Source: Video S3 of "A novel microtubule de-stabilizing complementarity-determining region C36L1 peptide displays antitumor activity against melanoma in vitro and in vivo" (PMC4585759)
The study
The authors take a 17-amino-acid synthetic peptide, C36L1, copied from a conserved part of a human antibody light chain, add it to cultured mouse (B16F10-Nex2) and human (A2058) melanoma cells, and test what it does to the cells and their organelles.

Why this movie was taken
It is one of two time-lapse movies (S2 and S3) following mitochondrial membrane potential, one for each cell line. From the order in the text this one is probably the human line A2058, but no label confirms it. Cells were pre-loaded with TMRE (red), a dye that collects in mitochondria according to their membrane potential, so its brightness reports that potential. Wide-field fluorescence, 37 °C, 5% CO2. Top panel: control without peptide; bottom panel: C36L1, 5 nmol per 1,000 cells. The methods give one image every 10 min; the printed clock runs from 1 h to 6 h. No scale bar.

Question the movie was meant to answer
Does mitochondrial membrane potential behave differently over time in cells with the peptide and in control cells, and if so, when and how?

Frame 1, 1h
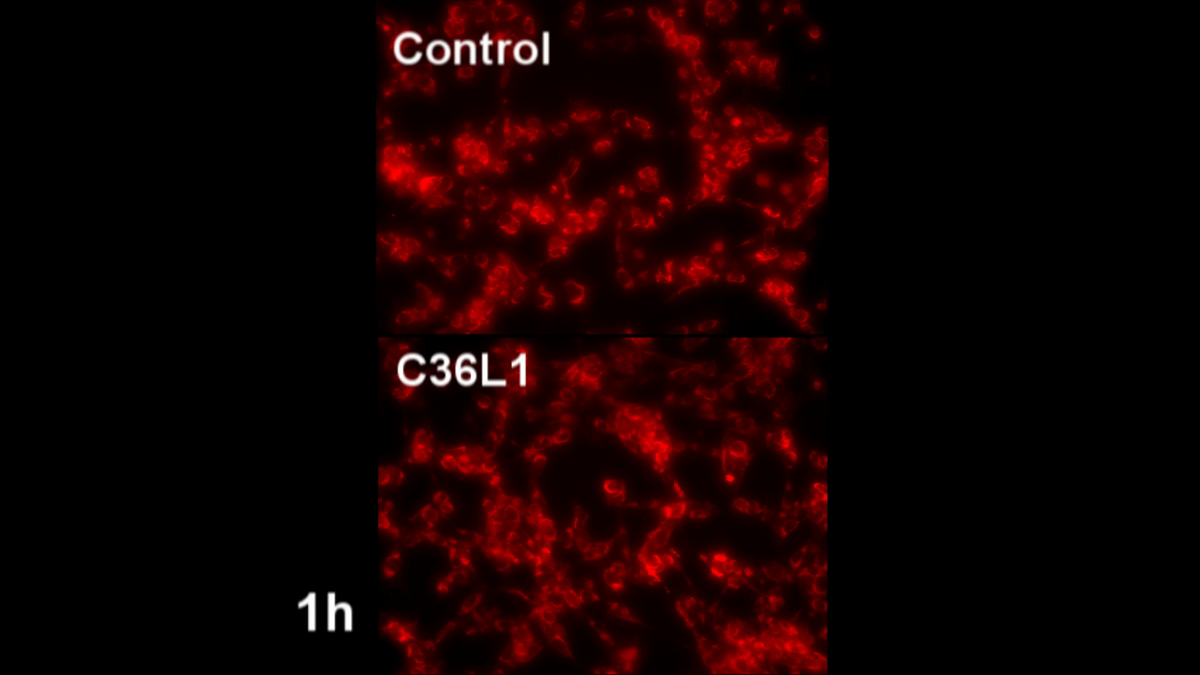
These melanoma cells keep their mitochondria charged. The respiratory chain pumps protons out across the inner membrane, and the resulting voltage, negative inside, drives ATP synthase and the import of proteins and calcium. TMRE is a positively charged, membrane-permeant dye that follows this voltage into the matrix. If the inner membrane depolarises, the dye leaks back to the cytosol and eventually out of the cell, so the cell dims and its mitochondrial pattern blurs. The experiment asks whether C36L1 disturbs this charge, directly or through upstream stress such as calcium overload or apoptotic permeabilisation.

At 1 h, both populations hold polarised mitochondria. In most cells TMRE forms a ring or crescent around a dark nucleus, the perinuclear mitochondrial mass, and in stretched cells it extends into thin processes. Control cells include many compact, rounded ones and clumps; the treated field has somewhat more spread, elongated cells in connected groups, so the peptide has caused no evident general collapse or rounding. Cells already differ in brightness within each field, but clumps look brightest partly because wide-field light adds up through stacked cells. Plasma-membrane potential and dye loading also affect TMRE, so each population's change from this starting point will tell more than brightness between panels.

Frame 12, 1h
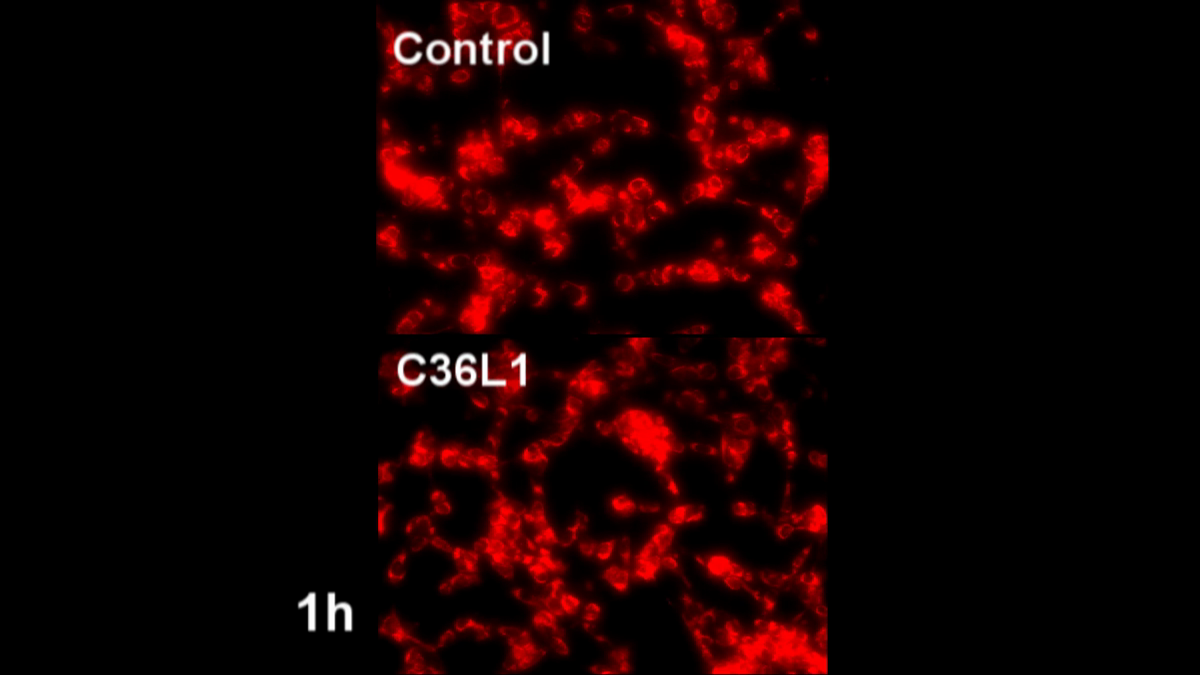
Mitochondria in both populations still hold their charge, and TMRE has become brighter with and without C36L1. Perinuclear rings and crescents stay distinct around dark nuclei, so the peptide shows no sign yet of a general depolarisation, which would dim and blur them.

Because control cells brighten too, by roughly two fifths per cell and not much less than treated ones, most of the rise is not a peptide response. It is steepest early in the interval and then slows. Dye may still be moving into the matrix, or respiration may be recovering after handling, both of which would raise TMRE in the two cultures together. The space between cells darkens at the same time, which fits dye uptake but also a changed display scale, so I would not call this hyperpolarisation.

Cells also shift and draw into tighter groups in both fields. Some spread treated cells look more compact and their processes less evident, which probably stacks mitochondria and adds brightness. The densest clumps now saturate, hiding any further rise there.

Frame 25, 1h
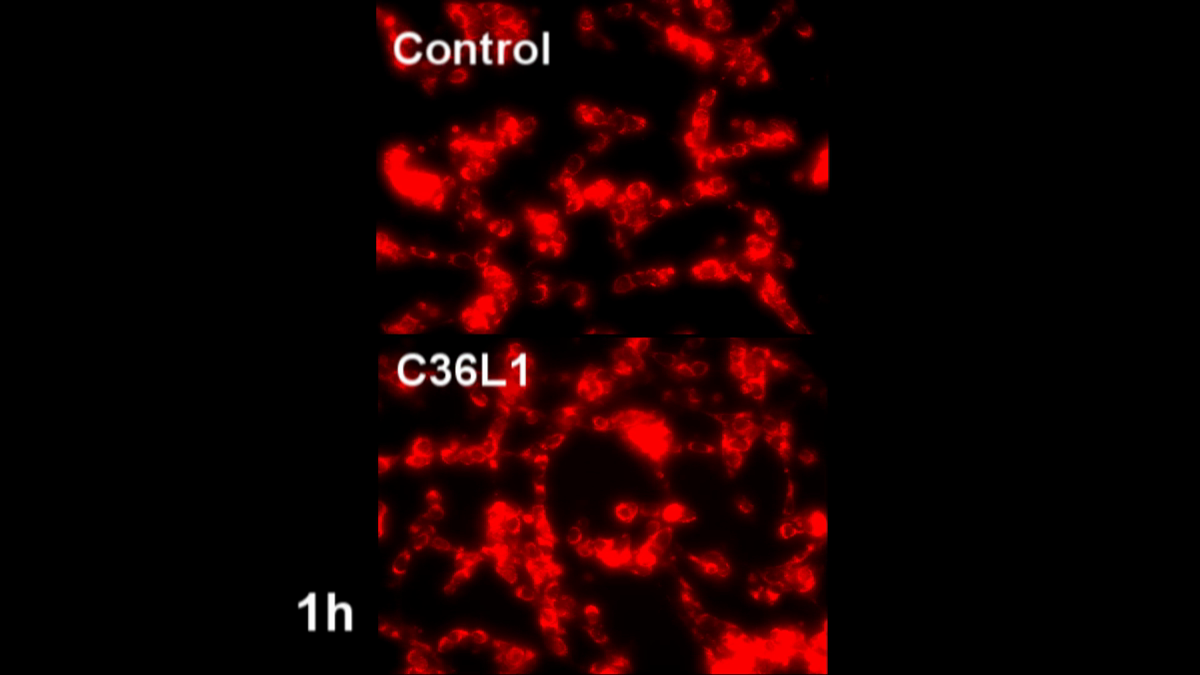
Mitochondria stay charged in most cells of both populations, and C36L1-treated cells go on gaining TMRE, by roughly a tenth per cell, after control cells have levelled off. This could be a brief hyperpolarisation, but compacting cells stack their mitochondria and a faint haze now fills the treated gaps, so the extra light is not firm evidence of higher potential. The haze could be released dye, stray light or scaling.

Cells meanwhile pull into denser aggregates with or without the peptide, probably through cell-cell adhesion and actomyosin contraction. In the control, a chain of cells breaks into separate groups and the large clump rounds up. In the treated field, a big aggregate compacts, its cell bridge to a neighbour thins, and nearby cells merge into a bright mass.

Two treated cells change individually. A small isolated cell fades steadily, and a brightly filled one dims into a ring around a dark nucleus. The first could be early depolarisation, but also focus drift or detachment; the second keeps its perinuclear pattern, so it may simply be flattening. Neighbours stay bright, so there is still no population-wide loss of potential.

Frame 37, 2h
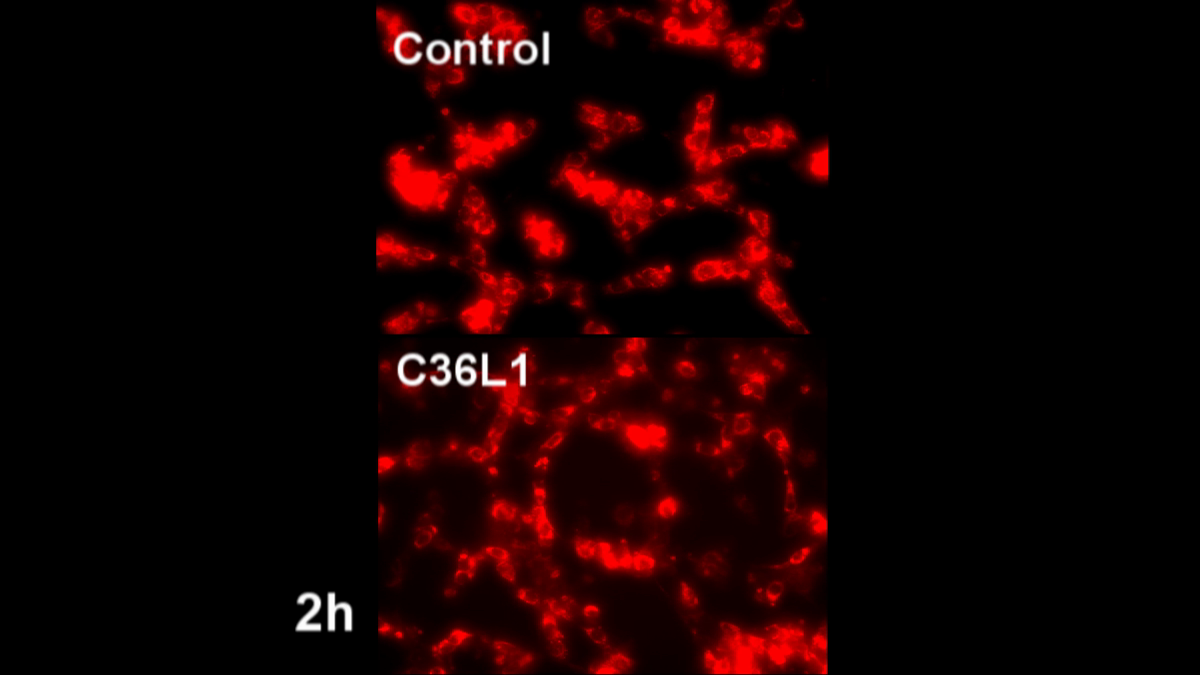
Mitochondria in many C36L1-treated cells now lose their charge, while control cells keep bright perinuclear TMRE as they go on clumping. This is the first clear loss that separates the populations. It goes cell by cell: a bright ring-shaped cell in the open space holds steady, then drops to a faint ghost within two or three images, while its compact neighbour stays bright. A stretched cell nearby blurs and fades more gradually, and the large group on the other side of the open space breaks into dim, hazy cells among surviving rings.

Such sudden loss in single cells suits a threshold event, perhaps permeability transition or apoptotic outer-membrane permeabilisation followed by respiratory failure. Plasma-membrane depolarisation or rupture would also release TMRE, so the dye cannot tell which comes first. Sharp neighbours argue against focus drift or bleaching as the main cause, and the ghost against detachment of that cell.

Treated cells also begin to move less than controls, including cells that still hold TMRE. Lost charge in a given cell is therefore probably not needed to slow it; a shared effect on the cytoskeleton is possible. Haze between treated cells has grown, so the earlier trace may have been released dye after all, though display rescaling could contribute.

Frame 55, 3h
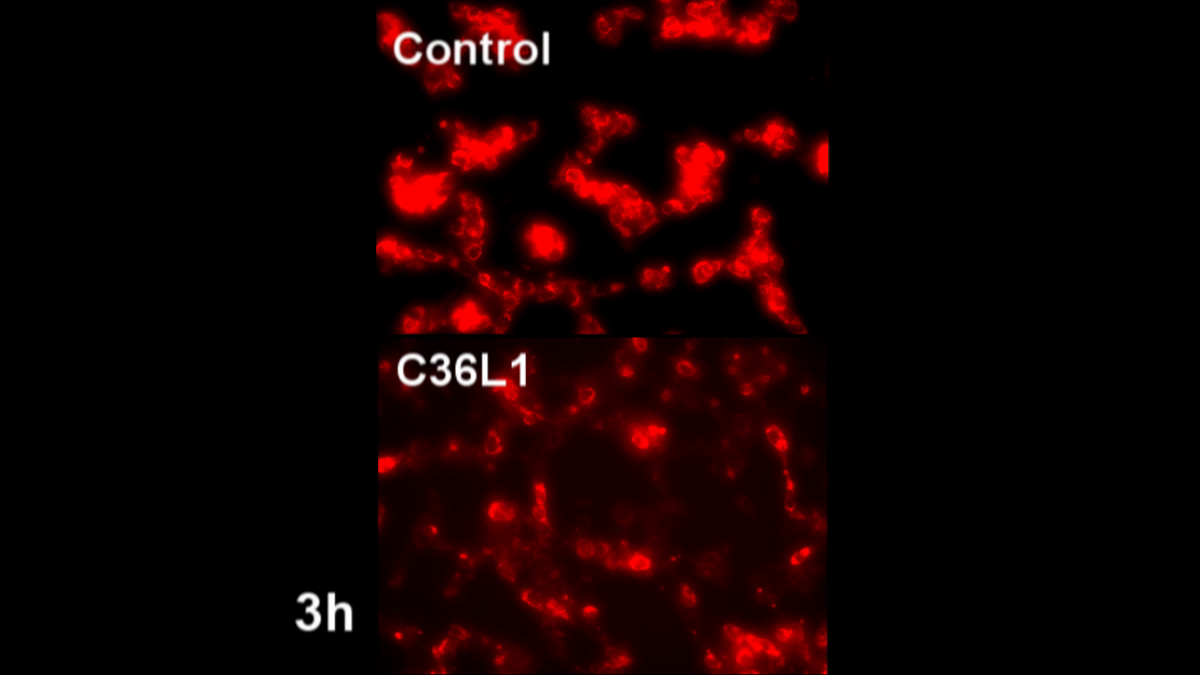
Depolarisation now spreads through most of the C36L1-treated population, while control mitochondria keep their charge. The loss is still staggered: the compact cell that outlasted its ghostly neighbour in the open space stays saturated with TMRE early on, then falls to a faint ring within two images. That ring fades in the same place, so dye loss from a cell still attached fits better than detachment. Cells along the rim of the open space drop out one after another, yet scattered neighbours keep sharp perinuclear rings, so bleaching or defocus cannot explain the pattern. Cells probably reach a common failure threshold at different times, through differences in peptide uptake, calcium load or apoptotic priming.

Treated cells nearly stop moving in the same interval, to about a quarter of the control displacement by its end. Those that keep TMRE slow as much as the rest, so the arrest does not simply follow each cell's own depolarisation. Aggregates are not spared: the large treated one dims from a saturated mass to separate rings and hazy cells, probably because many members lost their dye, although loosening would also reduce stacking.

Control cells meanwhile contract a column into a rounded, saturated clump, and a thin chain breaks. Aggregation alone therefore does not cause the collapse. The treated haze no longer clearly grows, perhaps because released dye is diluting into the medium.

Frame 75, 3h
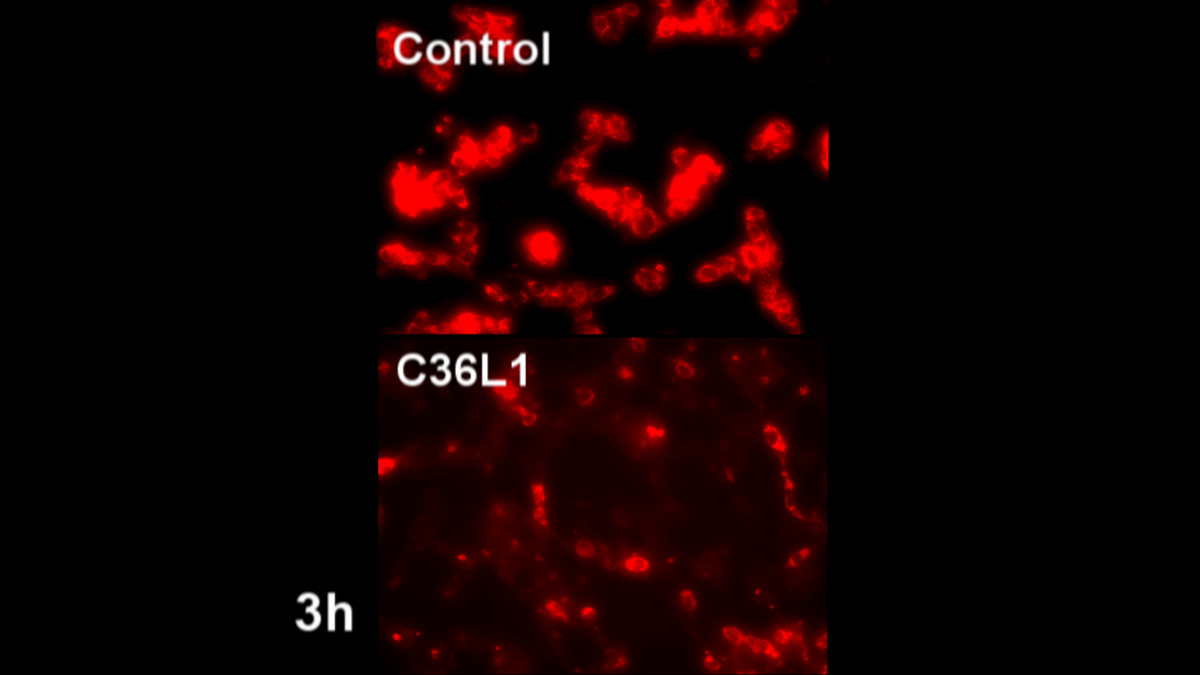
Mitochondria in C36L1-treated cells keep failing one cell at a time, mostly early in this interval; a resistant minority then holds its charge. A bright rounded cell left of the open space falls to a diffuse ghost, and a ring-shaped cell near it all but disappears, while the stretched pair between them and the open space stays bright. That contrast within a few cell widths again suggests a threshold failure in each cell.

The remaining cells include a sharp perinuclear ring below the open space and a long cell whose process still carries TMRE. They may have taken up less peptide, buffer stress better, or simply be failing later. The slower loss could also reflect how few charged cells remain. One bright pair shrinks to a compact remnant, possibly by condensation or partial dye loss.

Control cells stay charged as they tighten their clumps and pull a thin network into separate groups. A few thinner groups dim slightly, but their rings persist, so cells may be spreading or shifting out of focus there.

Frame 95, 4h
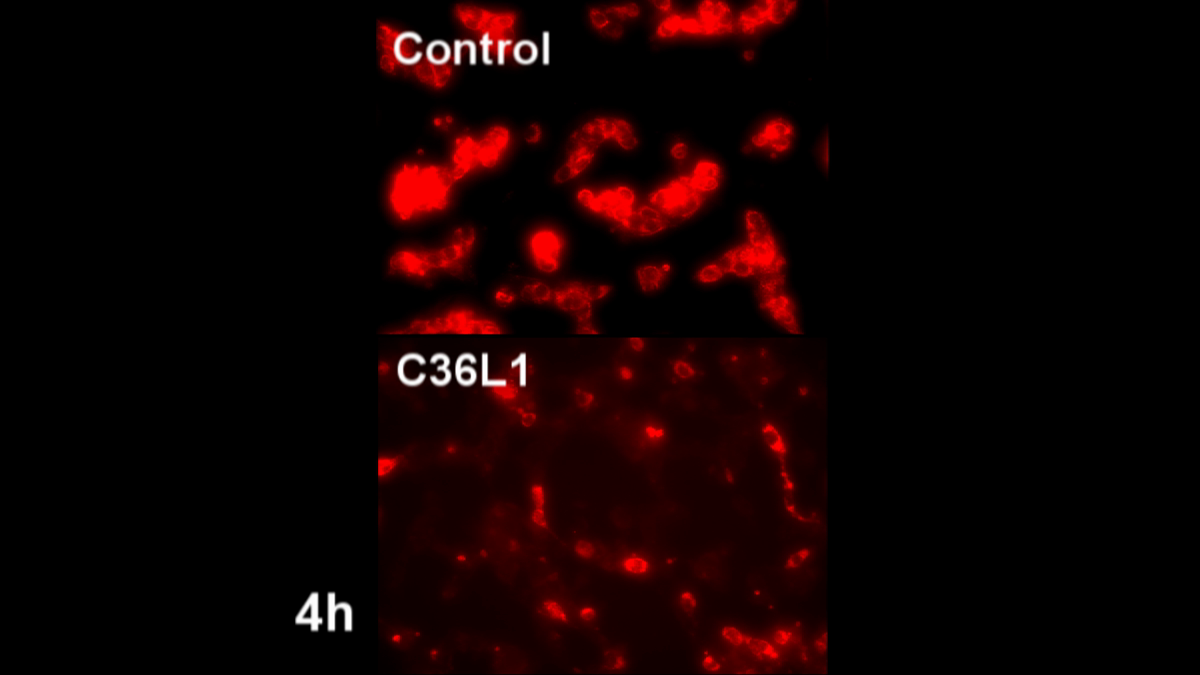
The wave of mitochondrial failure in the C36L1-treated population has nearly run out. The same minority of cells keeps its TMRE throughout, including the perinuclear ring below the open space and the long cell with its beaded process, while already depolarised ghosts fade slightly further. No bright cell clearly collapses; the few losses are in weakly stained cells, such as a thin spread one at the edge of the large group.

The treated cells stay as still as they became while most were losing TMRE, keeping their positions and outlines. ATP shortage or a seized cytoskeleton could explain this. It also qualifies my earlier "resistant minority": their rings suggest retained potential, but some compact, filled remnants may be dying or dead cells holding bound dye. An uncoupler such as FCCP would separate these.

Control cells stay charged and motile. A hooked group pulls free of the clump below it, the large aggregate draws in its flanking cells, and a saturated column loosens into distinct rings as it joins its neighbour. That column's dimming therefore probably reflects less stacking, since its perinuclear pattern persists.

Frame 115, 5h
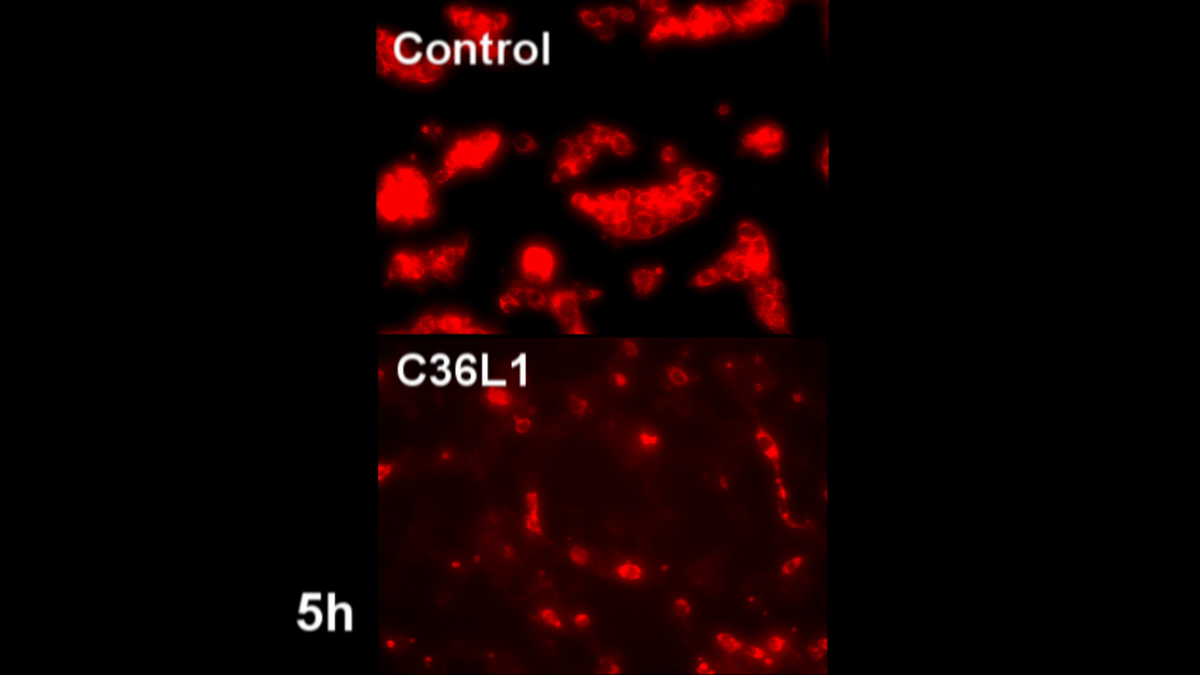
Mitochondrial charge in the C36L1-treated cells has settled near a low plateau, but failure has not ended. In the large group a ringed cell loses its dye over a few images, leaving a smaller bright remnant beside its neighbours, which stay charged. The other rings and the long cell with its beaded process persist, and the ghosts do not refill, so no depolarised cell shows recovery. Treated cells hold their positions relative to one another, apart from a slow shift shared by the whole field. This persistence suits survivors that escaped or have not yet reached the failure threshold, but dead remnants with bound dye would look equally static.

Control cells remain charged and keep remodelling. Two neighbouring groups fuse into one smooth, lens-shaped aggregate, gradually, and rings in its formerly saturated part become easier to resolve, probably as stacked cells spread or come into focus. The broad bridge between the largest clump and its elongated neighbour thins to a single ring-shaped cell, which still spans them, while a small rounded clump absorbs the ring-shaped cell at its edge. Such coordinated adhesion and contraction probably needs ATP, so their TMRE likely reflects working mitochondria, although glycolysis could also supply it.

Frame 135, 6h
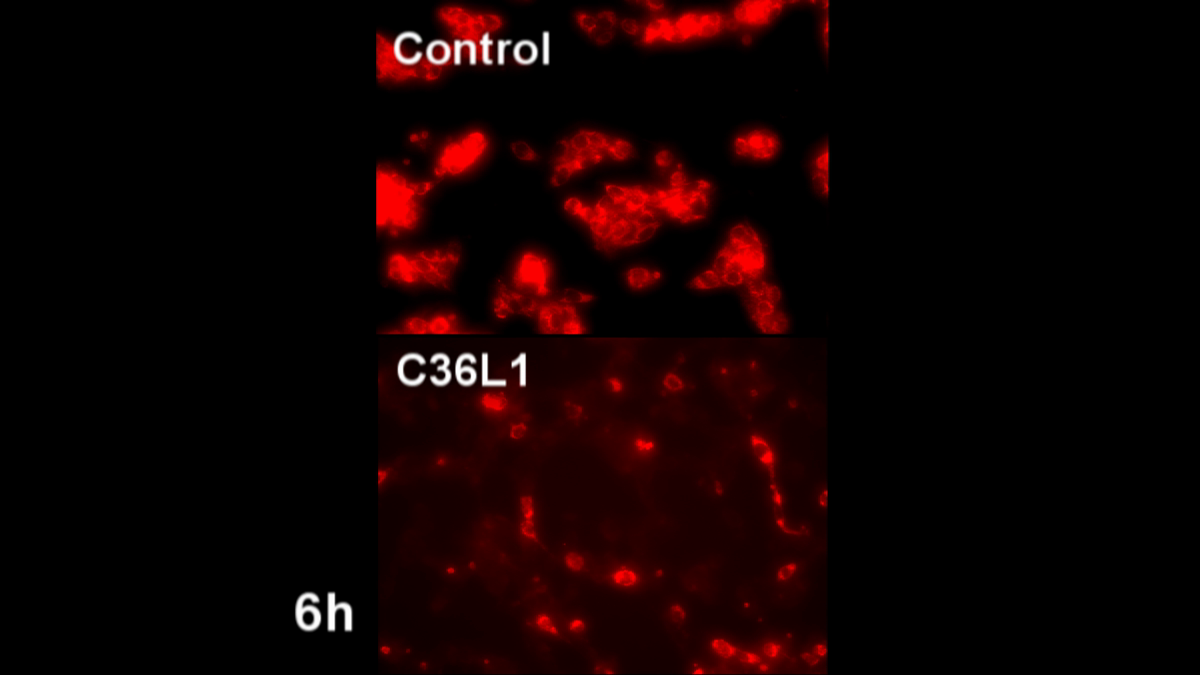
C36L1-treated mitochondria stay at their low plateau, though loss has not stopped completely: a weak perinuclear ring near the field's edge fades gradually to almost nothing, and a small spot left in the hazy group beside the open space drops late, while brighter cells persist. Depolarised ghosts still do not refill. The lower cell of the stretched pair and the bright cell below the open space now show clearer rings around dark nuclei. That weakens, for these cells, the idea of uniformly stained dead remnants, although a slight focus change could sharpen them.

Control cells stay charged and mobile. The lens-shaped aggregate becomes notched and two-lobed, so its fusion did not settle into a stable shape. A saturated rounded clump extends toward the ringed cells below. The cell linking the elongated group to the largest clump shifts its main contact to the clump, keeping a thin link to the group. One small rounded control cell moves abruptly across the gap to lie beside the upper clump, still carrying TMRE; the jump within one image suggests that it is only loosely attached.

By 6 h, TMRE retention separates the populations: staggered loss after C36L1, with no collapse in controls. The mechanism upstream remains unresolved.

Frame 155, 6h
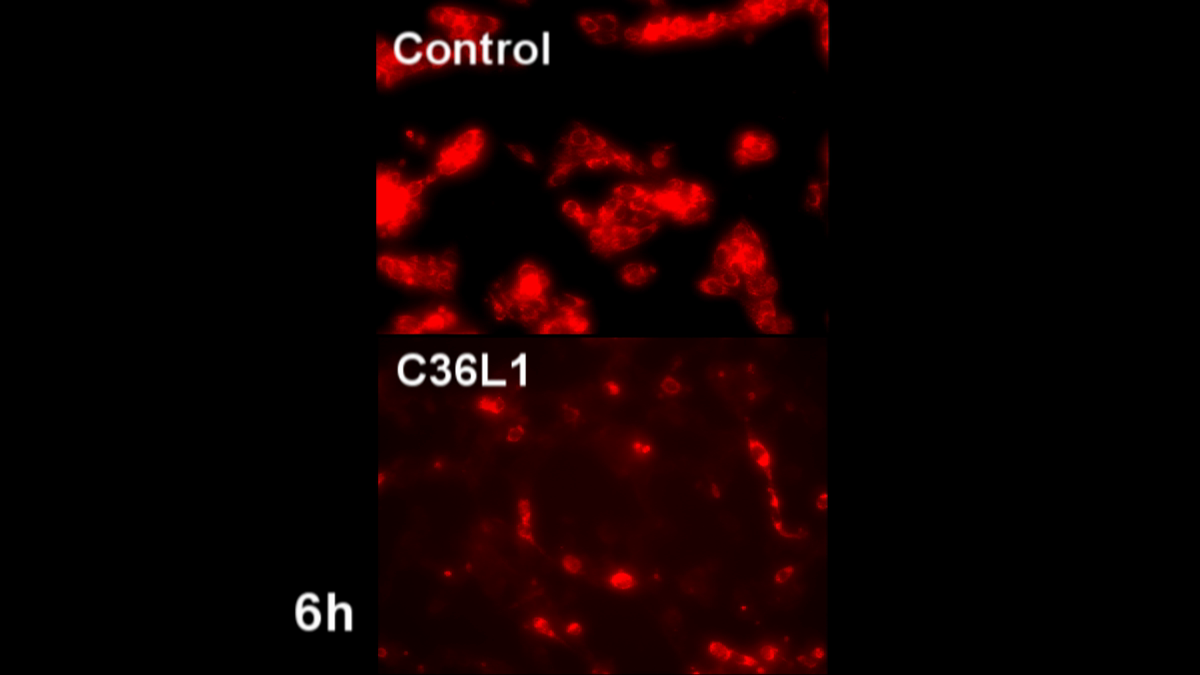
Mitochondria in the C36L1-treated cells still fail one at a time, although most survivors hold their charge. A dim but distinct perinuclear ring to the right of the bright cell below the open space falls to a faint ghost over a few images, while its brighter neighbours and the long cell with its beaded process persist. This fits a late threshold failure better than general bleaching. The bright cell itself fills in and its nucleus becomes less distinct, so last interval's clearer ring there may have been a focus effect and is weak evidence of survival. No ghost recovers its dye.

Control cells keep their charge and go on exchanging contacts. The thin link between the elongated group and the largest clump persists and becomes a short chain of cells. The rounded, saturated clump settles among the ringed cells below and resolves partly into rings, while one lobe of the notched aggregate becomes more saturated. These opposite brightness changes probably reflect shifting cell stacking. The control field dims by a few percent overall, which less stacking or slight bleaching could explain, with no sign of mitochondrial collapse.

